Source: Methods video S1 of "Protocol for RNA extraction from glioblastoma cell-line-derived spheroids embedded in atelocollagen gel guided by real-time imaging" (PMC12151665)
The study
The authors describe how to make spheroids from the human glioblastoma cell line SF126, embed them in atelocollagen (a type I collagen derivative) gel, follow them by live imaging, and collect total RNA at a chosen time.

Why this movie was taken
It appears to be the control, a spheroid left in culture medium without gel, for comparison with embedded spheroids; the frames carry no condition label, so this is inferred from file order and appearance. About 8,000 cells were plated in a round-bottom ultra-low attachment well and cultured for 3 days before imaging. Single panel, phase contrast, no fluorescent marker, Incucyte Zoom, 4x objective. The paper states images were taken every 1 h; the file repeats frames, with few distinct ones. The printed clock runs from day 0, 0:00 to 18:00 in the usable frames. Scale bar 800 µm; field 4.25 x 3.17 mm.

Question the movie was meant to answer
What, if anything, happens over time to the spheroid's size, shape, outline and position, and to the area around it, when there is no gel?

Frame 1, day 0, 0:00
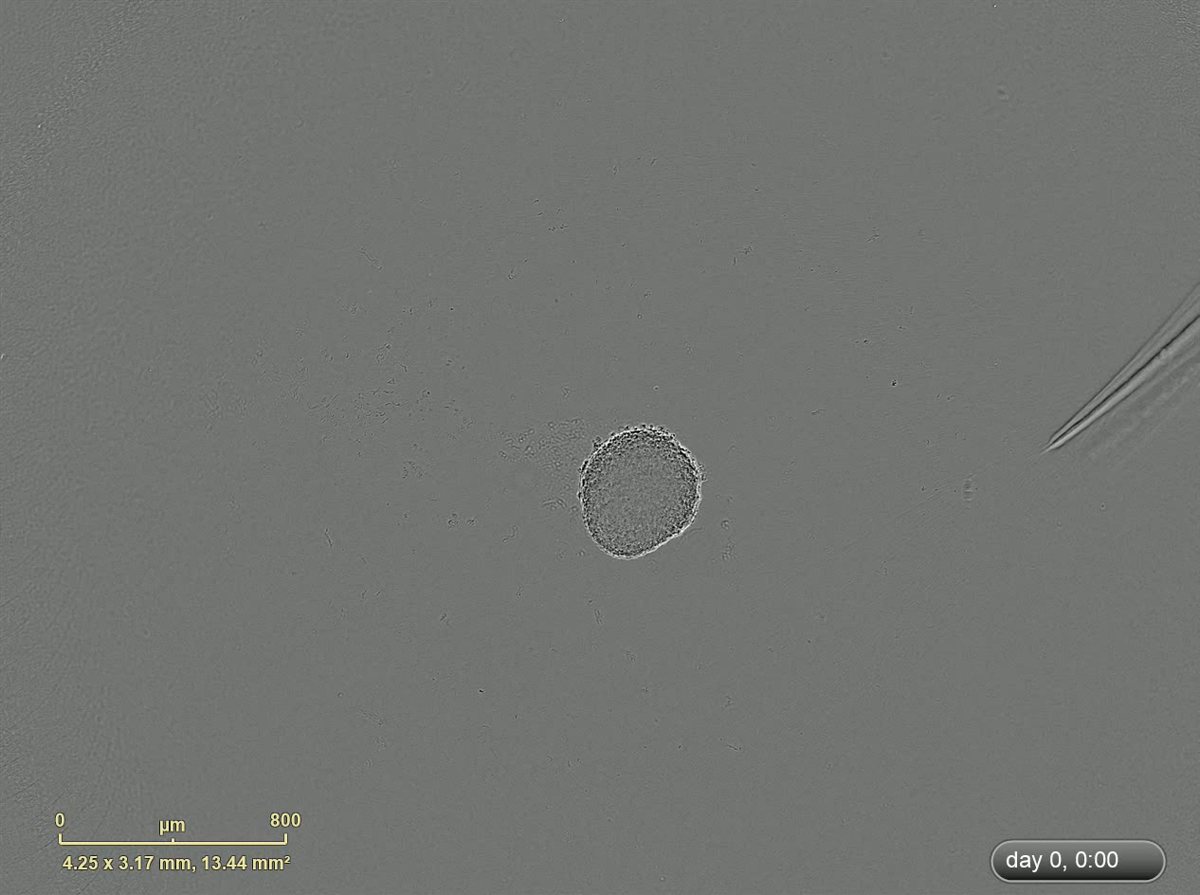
SF126 glioblastoma cells, denied a surface to grip by the ultra-low attachment well, have gathered over three days into a single compact spheroid. In such aggregates, cells generally hold together through cadherins and matrix they secrete themselves, while actomyosin tension pulls the mass toward a sphere. Oxygen and nutrients enter only from the surface, so spheroids of this size often have a proliferating rim and a more hypoxic, quiescent core, though phase contrast cannot show that here.

Glioblastoma cells are invasive, but to leave the mass they need something to pull on. Collagen offers integrin ligands and fibres for traction. This well, probably the gel-free control, tests what the spheroid does with cohesion and growth alone.

At the start, the spheroid is about 430 by 460 µm, nearly round but slightly flattened along one flank, so tension has not made it a perfect sphere. Its border is sharp and continuous. Small rounded bumps along part of the rim are probably loosely attached or blebbing cells, living or dying. No strands or elongated cells extend outward. The sparse granular material nearby, densest beside one flank, is probably shed cells and debris that never joined the aggregate; nothing in this single frame suggests migration.

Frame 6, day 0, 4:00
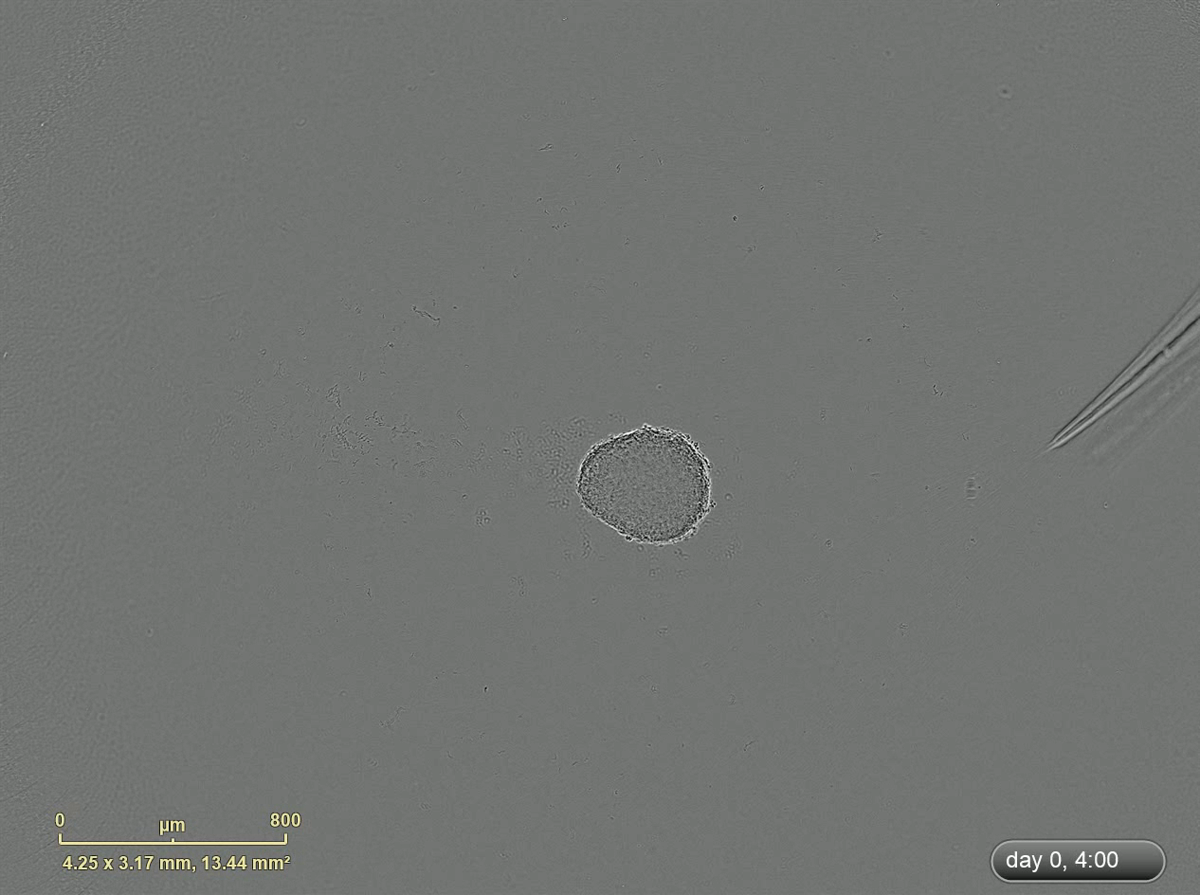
The spheroid has turned nearly a quarter-turn clockwise as one cohesive body, rather than merely reshaping. The hourly frames show the turn in steps, small in the first hour, then about 25° and about 40°, and nearly complete by 3:00. The flattened flank, the long axis and the texture of the spheroid's face swing together, which remodelling by actomyosin tension would not readily produce. The cells therefore mostly keep their neighbours while the whole mass moves. Without gel or adhesion to anchor it, the mass can be turned by convection or plate movement, so rotation need not mean active motility.

The spheroid is also slightly more elongated, about 475 by 410 µm, so some tilt or reshaping probably accompanies the turn, but its projected area is unchanged within error. Four hours is short for proliferation to show, and any cell gain may be offset by shedding or compaction. The rim cells still send out no strands. The granular patch stayed on the same side of the well while the spheroid turned, which supports loose debris rather than cells growing out from it. Farther off, scattered debris has begun to gather into two clumps, probably drifting and sticking passively.

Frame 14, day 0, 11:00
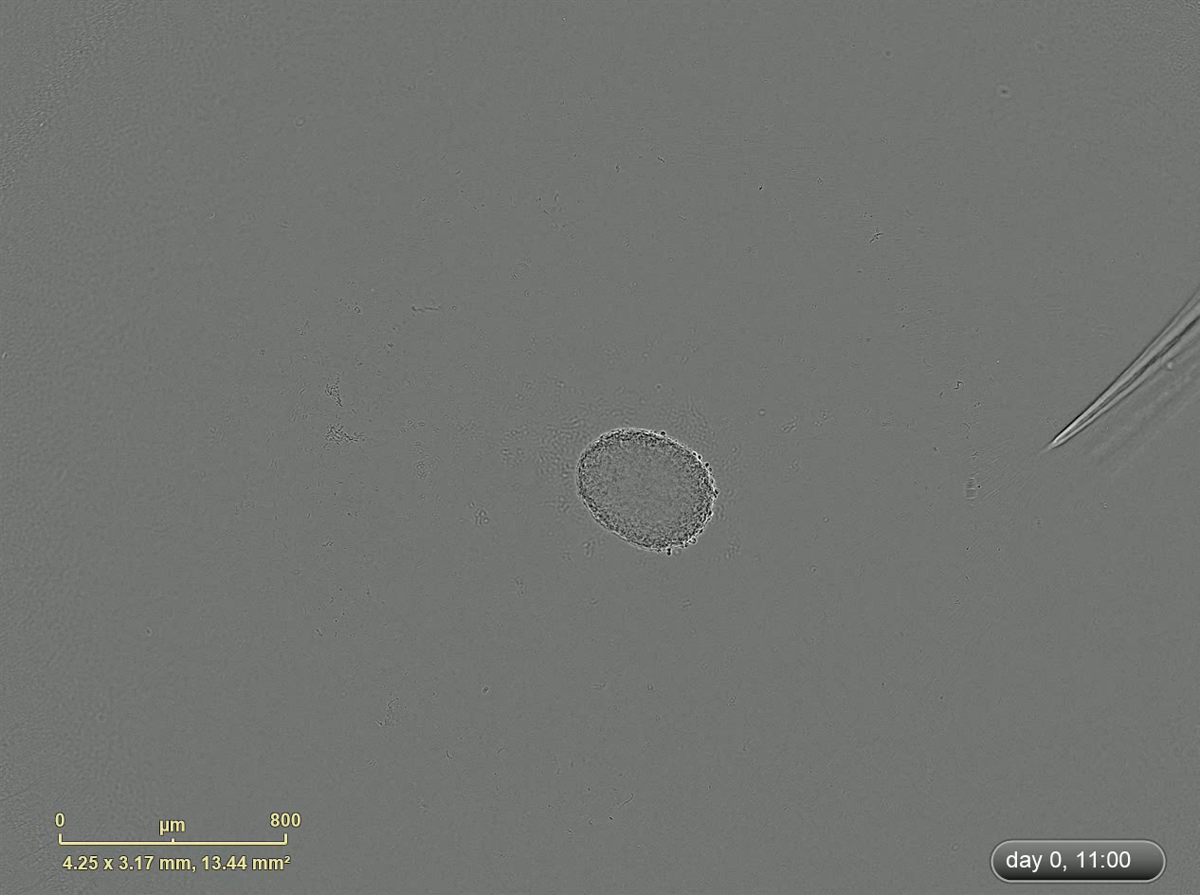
The spheroid has become a smoother oval while staying cohesive. The angular corner on its upper rim at 4:00 is gone, and it now measures about 500 by 390 µm. Most of the lengthening was over by 6:00 to 7:00 and then held, while the long axis only rocked back and forth by some 20°, so the flattened flank and most rim bumps still face roughly the same ways. An in-plane turn alone cannot explain this longer outline. Either the cells are rearranging under cortical tension, or the unanchored, non-spherical mass has tilted to show another profile; a single projection cannot separate these. Through much of this interval the texture of the spheroid's face could not be matched from one hour to the next, as it could during the earlier turn, and elongation argues against simple rounding up, so tilt probably contributes.

Projected area is nearly unchanged, giving no clear sign of net growth. Small round bodies stand out more distinctly along the rim, probably blebbing, dying or loosely held cells, but none forms an invasive strand.

The distant debris clumps have stayed in place and become more compact, consistent with passive settling. The old granular patch beside the spheroid is also unchanged, but from about 9:00 a new, fainter haze builds up off the upper right rim. It faces the part of the rim that carries many of the round bodies, so it may be material they shed, though it is too indistinct to identify.

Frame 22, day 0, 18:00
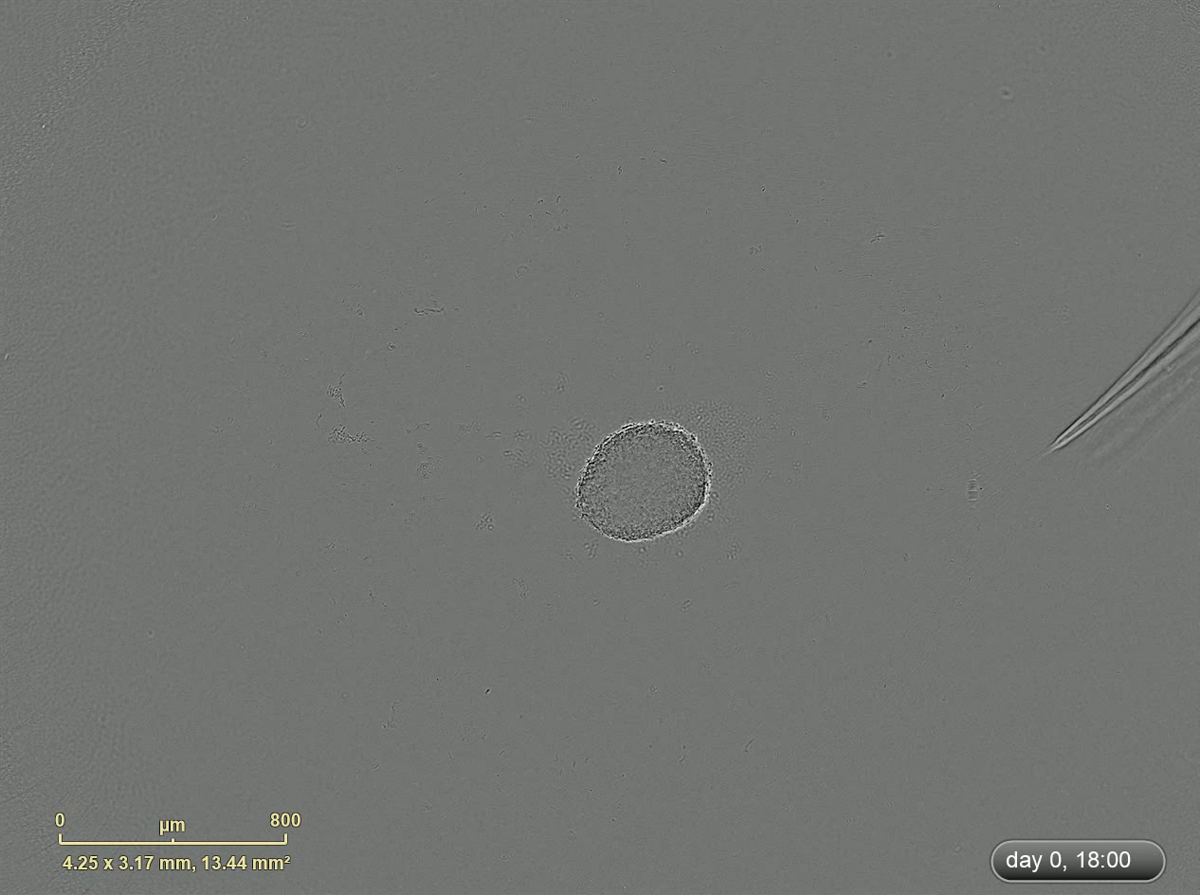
The SF126 spheroid remains one cohesive, unanchored body, and it has swung one way and then back. Between 12:00 and 13:00 it turned about 60° clockwise, carrying the texture of its face with it, and stood nearly upright until 14:00. It then turned back counterclockwise by about 100°, so by 18:00 its long axis slants the opposite way, a net change of only about 50°. Distant debris clumps held their places throughout, so the spheroid itself moved. Reversal of direction suggests a loose body being nudged more than steady, cell-driven rotation, though nothing here reports the force. In the last hour its centre also shifted by about 25 to 30 µm and a flattened flank appeared along its lower right, fitting tilt, although reshaping by cortical tension remains possible.

The outline measures about 485 by 410 µm, less elongated than at 11:00, with projected area still unchanged within error: 18 hours gives no clear net growth. Large round bodies, still on the right rim at 17:00, are gone at 18:00, leaving finer bumps; since the outline changed in that same hour, they may simply have turned out of profile, though they could also have detached or been reincorporated.

The fine granular haze off the upper right has kept thickening, mostly until about 16:00, and did not swing with the spheroid. It is probably debris or shed material lying loose nearby. No strands or elongated cells connect it to the rim, so the spheroid shows no invasive outgrowth, as expected if these cells lack a matrix for traction.

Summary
SF126 glioblastoma cells kept off any adhesive surface adhere to one another. In other cell lines, cadherin and an intact actin cytoskeleton build and compact such aggregates (PMC6361217), although neither is visible here. At 0:00 the spheroid is already compact and slightly flattened on one flank. By 3:00 it has turned nearly a quarter-turn clockwise as one body, carrying the texture of its face with it, so the cells mostly kept their neighbours. By 6:00 to 7:00 it projects a smoother, longer oval (about 500 by 390 µm at 11:00), which an in-plane turn alone cannot give. Between 12:00 and 13:00 it swings about 60° clockwise, then about 100° back by 18:00, when it is again less elongated. Tilting, reshaping under tension, or both could explain the changes of outline; the swings are turns of the whole body. Projected area stays constant within error, so any proliferation is too small to see or is offset by loss or compaction. The cells remain together and send out no strands, as expected if they lack a matrix for traction.

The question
Without gel, if this is indeed the control, the spheroid keeps its projected size and a sharp, cohesive border without outgrowth in every hourly frame to 18:00. The file continues to 36 hours, and still no strands appear. Its outline changes from nearly round (0:00) through slightly oval (4:00) to oval (11:00) and partly back (18:00). It turns repeatedly and in both directions while staying within about 30 µm of its place. Around it, the original granular patch persists on one side, and a new fine haze builds up off the upper right rim from about 9:00 to 16:00, without strands joining it to the rim. In the paper's companion movie, apparently the embedded test, the spheroid bears fine radial processes from its first frame, and by 18:00 elongated cells reach at least 500 µm from its centre; here the same distance stays empty of cells. The movie answers clearly for absent invasive outgrowth, but only partly for growth and shape, because it gives one projection of one spheroid.

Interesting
1. The spheroid elongates and then partly rounds while its projected area stays constant. The cells may be rearranging like a slow viscous tissue, or a non-spherical body may be tilting. I favour tilt as part of it, because the texture of its face is lost from hour to hour while the outline lengthens. Sparsely labelled nuclei in z-stacks would separate them, and blebbistatin would test for actomyosin-driven reshaping.

2. The spheroid turns as a unit, in bursts and in both directions. Attached epithelial colonies can rotate by collective migration (PMC9943890), but these cells have little to crawl on, so passive nudging by convection or plate movement is my guess. A fixed spheroid or a bead of similar size in a neighbouring well would test this.

3. Round bodies on the rim are distinct at 11:00 and still present at 17:00, but the large ones are out of sight at 18:00. Their identity is a guess: dying, mitotic or loosely held cells. They may simply have turned out of profile. Annexin V, a caspase reporter and a histone label would distinguish these fates.

4. Fine haze builds up on a new side of the spheroid. It begins before the large swing at 12:00 to 13:00 and faces a bumpy part of the rim, so vesicles or fragments shed by rim cells seem somewhat more likely than old debris swept there. I am fairly sure of the increase, but not of its source. A membrane dye applied before washing into a clean well, with cell-free wells as controls, would test shedding; LDH release would test for cell damage.

